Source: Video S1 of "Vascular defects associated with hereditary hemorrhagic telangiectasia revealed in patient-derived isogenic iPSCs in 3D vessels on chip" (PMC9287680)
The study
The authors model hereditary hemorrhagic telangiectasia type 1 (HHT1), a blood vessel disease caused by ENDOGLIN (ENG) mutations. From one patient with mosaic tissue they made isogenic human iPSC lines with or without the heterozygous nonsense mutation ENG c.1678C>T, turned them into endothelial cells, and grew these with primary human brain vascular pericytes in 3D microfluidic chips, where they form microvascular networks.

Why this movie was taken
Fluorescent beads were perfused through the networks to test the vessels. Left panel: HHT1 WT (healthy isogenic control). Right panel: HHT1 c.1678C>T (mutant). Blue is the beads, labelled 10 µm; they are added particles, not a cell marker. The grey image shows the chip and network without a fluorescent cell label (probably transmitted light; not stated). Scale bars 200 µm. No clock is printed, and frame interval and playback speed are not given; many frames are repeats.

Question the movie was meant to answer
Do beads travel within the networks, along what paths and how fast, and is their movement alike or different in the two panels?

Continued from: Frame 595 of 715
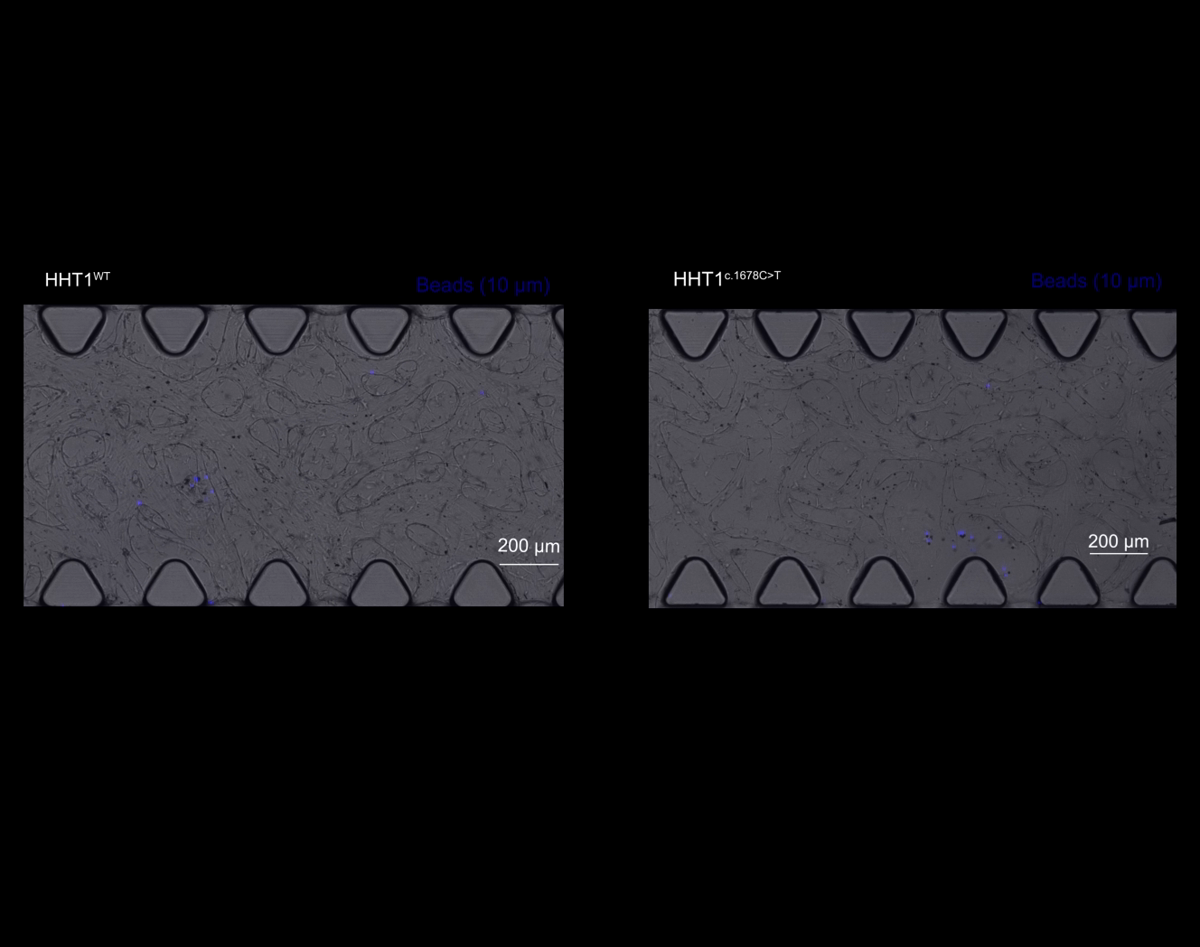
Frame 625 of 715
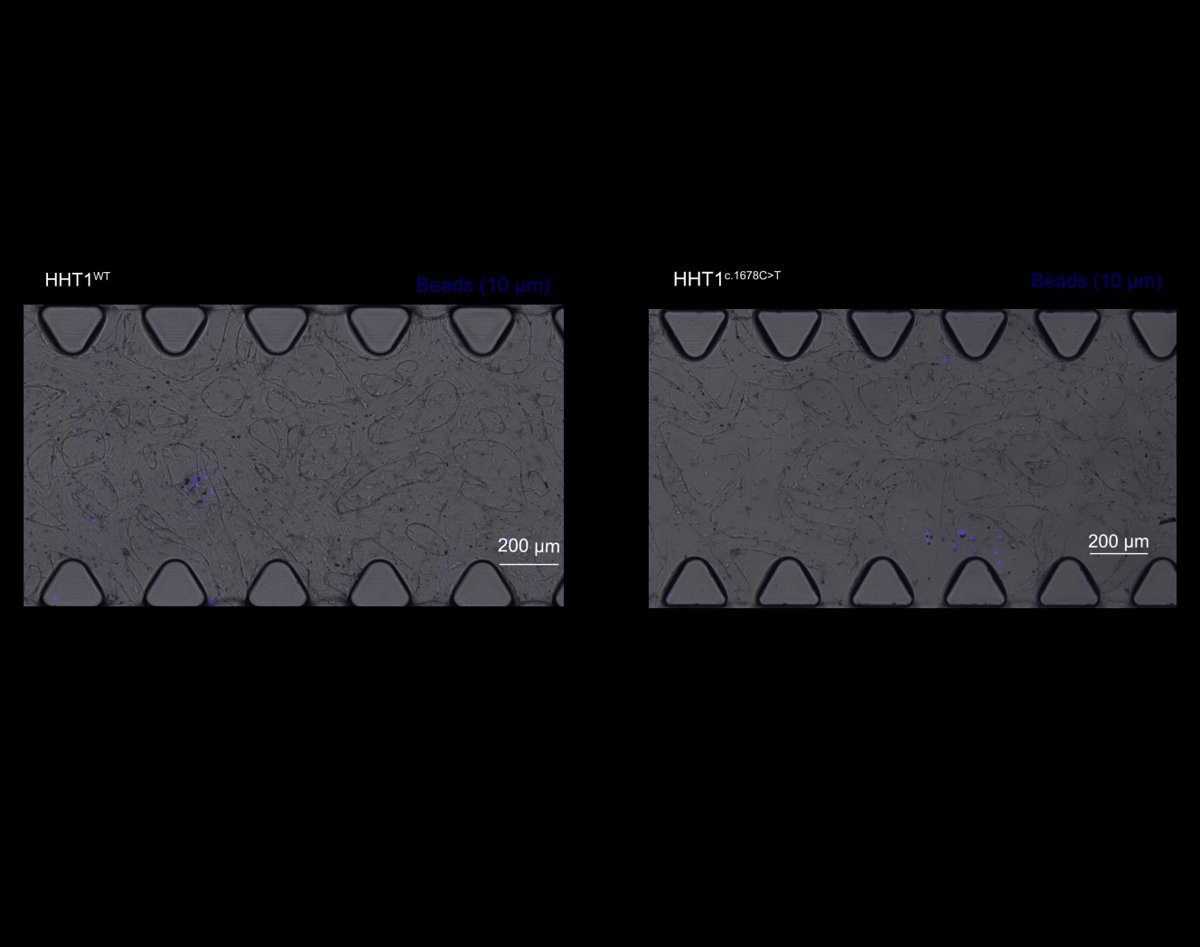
The WT network carries one bead across to an upper gap while the mutant's beads creep. The WT bead leaves the tip of the narrow matrix island, climbs past smaller islands, turns sideways below the upper posts and then rises steeply into a gap between them, about 0.85 mm in 22 frames. Its pace is uneven, probably as it passes between lumens of differing width, and fastest close to the gap.

WT flow is not uniformly fast: a bead entering from the lower side at the network's end advances only about 0.01 mm per frame. Another rises about 0.25 mm to the dark clump, slows sharply and comes to rest against the lodged beads, so the clump again traps a bead from a perfused vessel.

In the mutant, the far-end bead continues along the lateral lumen as it rises toward the arch beneath an upper-post gap, covering only about 0.16 mm in all. Beads in the lower gap also drift a few hundredths of a millimetre inward, so the one that had paused was not lodged. Flow here favours WT, but unequal driving pressure remains possible.

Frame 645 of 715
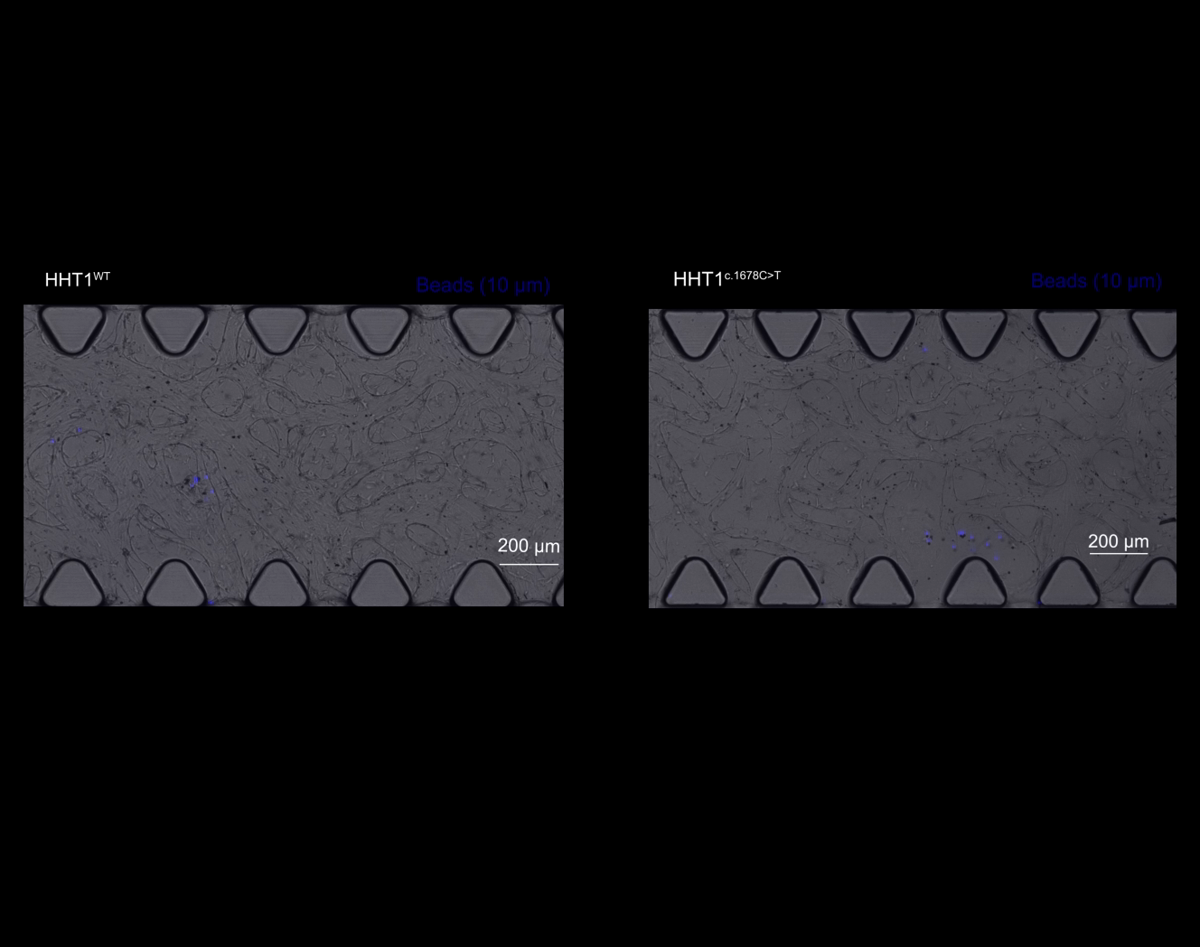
The WT network is carrying two beads in turn along what is probably one continuous lumen. The leader, likely the WT bead that had been creeping inward from the lower side, passes the foot of an irregular matrix island, swings toward the network's end, then bends back over the top of a rounded island, about 0.4 mm along its path. It speeds up on the way, so its earlier creep was temporary. The follower rises from a lower post along a similar curve and gains on it, covering nearly 0.5 mm in less time, perhaps in a faster part of the lumen's cross-section. At the opposite end a bead rises about 0.4 mm from a lower gap in six frames. All clump-associated beads now stay fixed, including the recent arrival.

In the mutant, the bead in the lateral lumen advances only about 0.09 mm and slows as it crests the arch beneath an upper-post gap. Two earlier beads slowed at this place too, so a wide stretch of lumen is the likeliest reason. The lower group barely moves. Flow again favours WT, but the mutant is sampled by one bead in its slowest stretch, and driving pressures remain unknown.

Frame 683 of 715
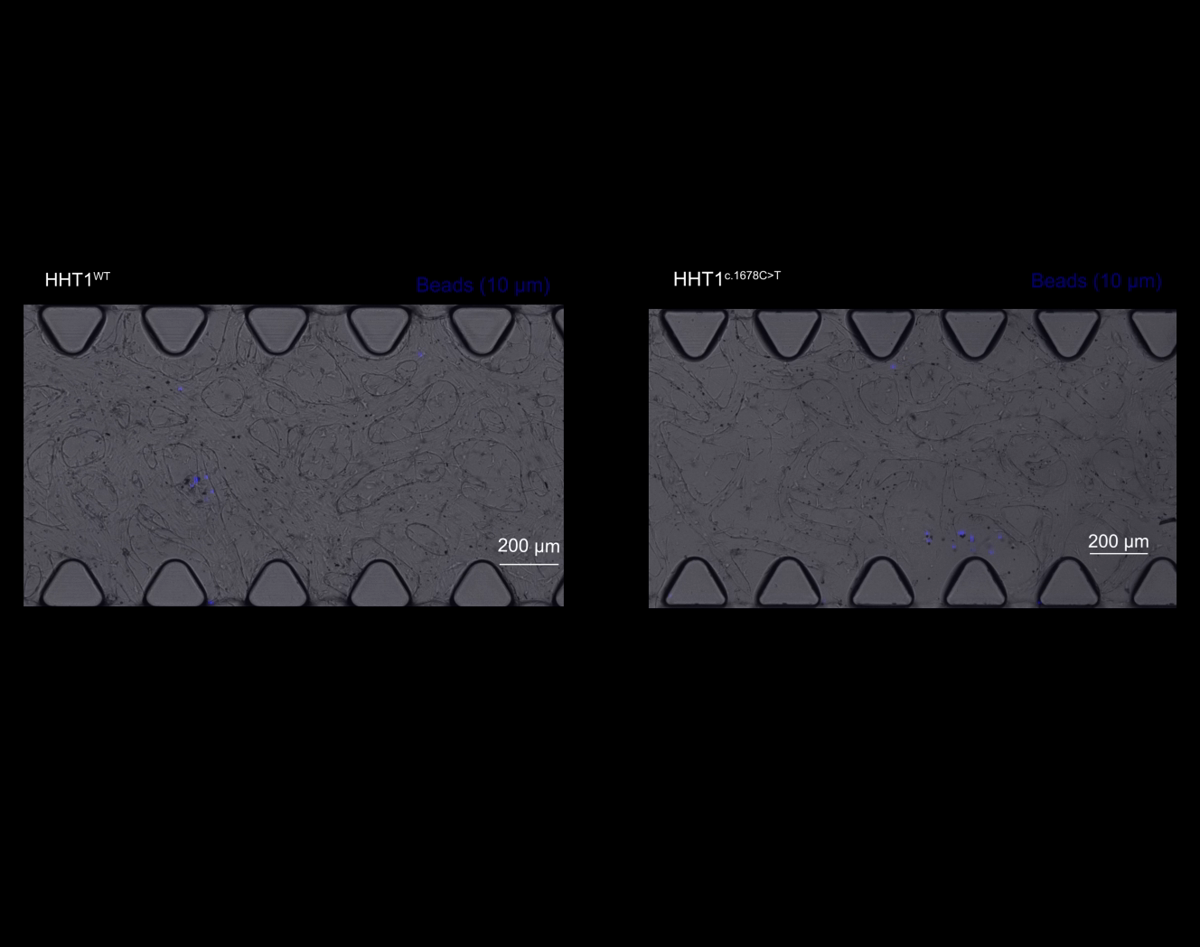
The WT network splits its flow below the upper posts. The two beads that had followed each other round the matrix island come together, the follower overtakes, and they part. The one now ahead slows and reaches a gap between posts, then is gone, consistent with exit. The other turns sideways beneath the neighbouring post and speeds up, so a junction must lie just below the posts. At the opposite end, a WT bead enters at a lower gap and climbs past a large island to near an upper gap, about 0.9 mm in twelve frames, so that lumen is much faster.

In the mutant, the bead beneath the upper gap does not exit but moves on about 0.12 mm to the neighbouring post's tip, at only about 0.003 mm per frame. It is the third bead to follow this curve in the same direction, so a fixed lateral lumen that arches under the opening is well supported. The first bead took about half as long over this arch as the second and third, which suggests flow in this lumen weakened after the start, though position within the lumen could also matter. Lodged beads in both networks barely move.

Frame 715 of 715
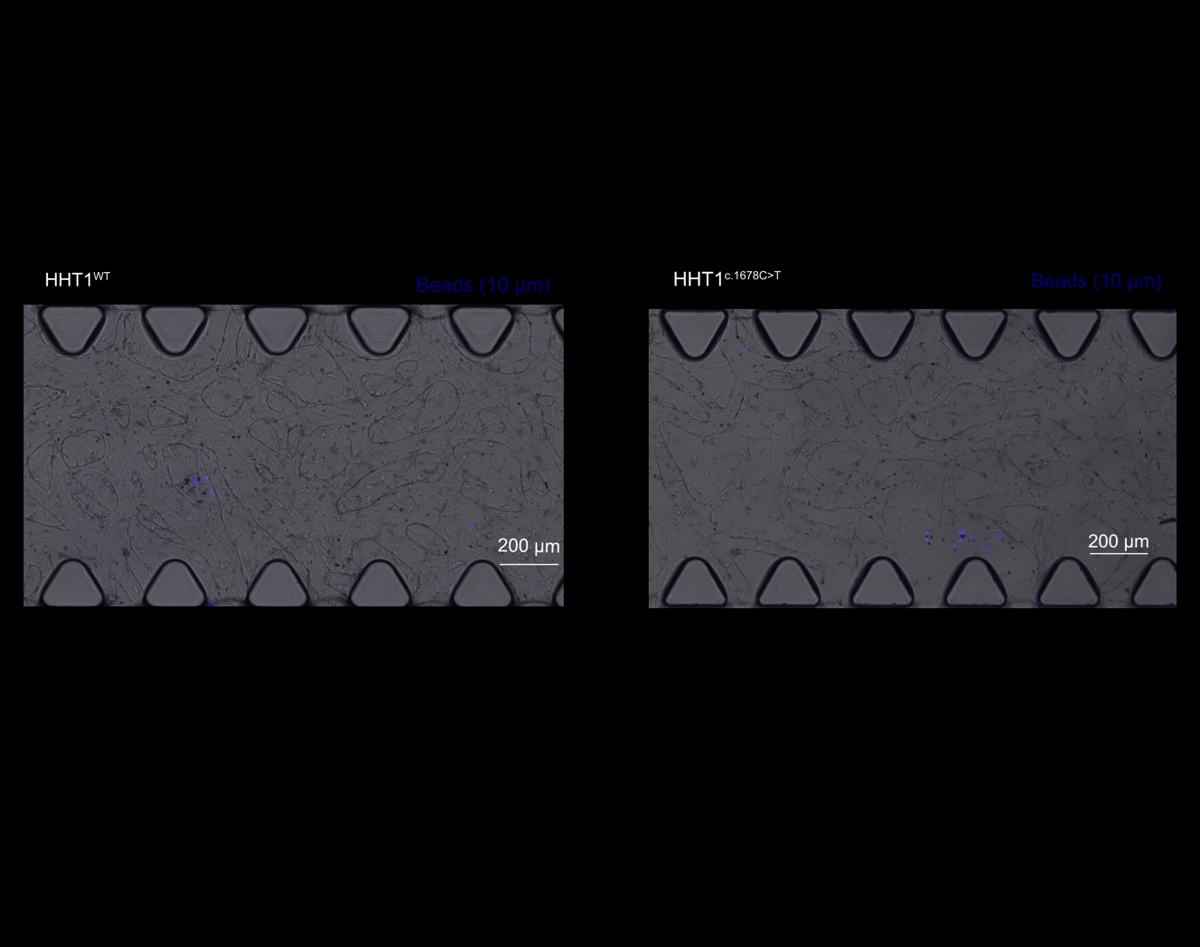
The mutant network carries its last tracked bead along the lateral lumen to the shared outlet. From the post tip the bead runs sideways below the upper posts, passes one gap, then turns up into the next, covering over 0.5 mm at roughly 0.018 mm per frame. Earlier mutant beads, from this route and from the lower inlet, all left by this gap, so one drain serves both paths.

In the WT, the dark clump captures yet another bead: it rises about 0.4 mm from a lower gap within ten frames and stops beside an already lodged bead. Another enters at a different lower gap and climbs about 0.3 mm, slowing from roughly 0.03 to 0.005 mm per frame. The bead that had been running sideways below the upper posts is gone by the next view.

Overall, both genotypes form open, perfusable networks with winding, uneven flow. In the WT about 30 beads were seen rising inward through six lower gaps; in the mutant only about six entered, all through one gap. WT beads also moved about four times faster per frame on average, with overlap only between slow WT and fast mutant beads. With one chip each and unknown loading, pressure and frame timing, this difference cannot yet be attributed to endoglin.

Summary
Human iPSC-derived endothelial cells, co-cultured with brain pericytes, have formed branching networks whose lumens run around islands that are probably gel matrix; in the study's dextran recording, tracer fills lumens between similar dark islands. A pressure difference, lower to upper channel, appears to drive flow; earlier chips of this kind were perfused by gravity [PMC8452600]. In the mutant, beads entered the field through one lower gap or from the far end, and all those followed to exit left by one upper gap. Beads from the lower gap crossed by different branches (frames 1-267, 73-147, 161-437). Three beads followed one lateral lumen (1-69, 307-517, 423-715), each arching under another gap and slowing there. In the WT, beads entered through six lower gaps and often moved at once: in file (551-587), parting at a junction (645-683), or crossing much of the network within a few frames (353-419). The WT clump trapped about five beads (115-131, 299-331, 613-627, 685-715), while a mutant pocket near the inlet collected others. Vessel outlines did not visibly change. Times are frame numbers because the real interval is unknown.

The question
Beads clearly travel within both networks, along winding, connected lumens from lower to upper side. The panels differ. About 30 WT beads were seen rising inward, through six gaps, against about six mutant beads through one gap, although many beads passed along the mutant's lower channel. Tracked WT beads typically moved about 0.04 mm per frame (middle half 0.025-0.04), with some passages probably near 0.3; mutant beads typically moved about 0.01, and the fastest crossing reached 0.03 (73-147). The ranges overlap only at slow WT and fast mutant values. Absolute speeds cannot be given. With one chip per genotype and unknown pressure, loading and frame interval, the movie shows slower, less distributed flow in this mutant chip but does not show that endoglin loss causes it.

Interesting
1. The mutant chip used one visible inlet and one main outlet; the WT used many. Narrower or fewer openings would raise resistance. In the dextran recording, one field each, median lumen width was about 70 µm in WT and 46 µm in the mutant. Sure of the routes, unsure of the cause. Test: equal imposed pressure on replicate chips, counting open gaps and lumen diameters blind, and restoring endoglin.

2. The mutant's lateral lumen slowed: the arch took 26, 48 and 54 frames for successive beads, with no clear trend in WT. A falling gravity head or different positions across the lumen could explain this. Moderately sure. Test: hold the pressure constant with a pump and track many small tracers.

3. Slow mutant beads sped up at one point near the inlet, while others drifted into a pocket, and the WT clump trapped beads beside an open route. Junctions probably divide conducting limbs from stagnant ones. Sure of the arrests, unsure of what traps them. Test: stain endothelium, pericytes and dead cells, image lumens in 3D and perfuse beads of several sizes.

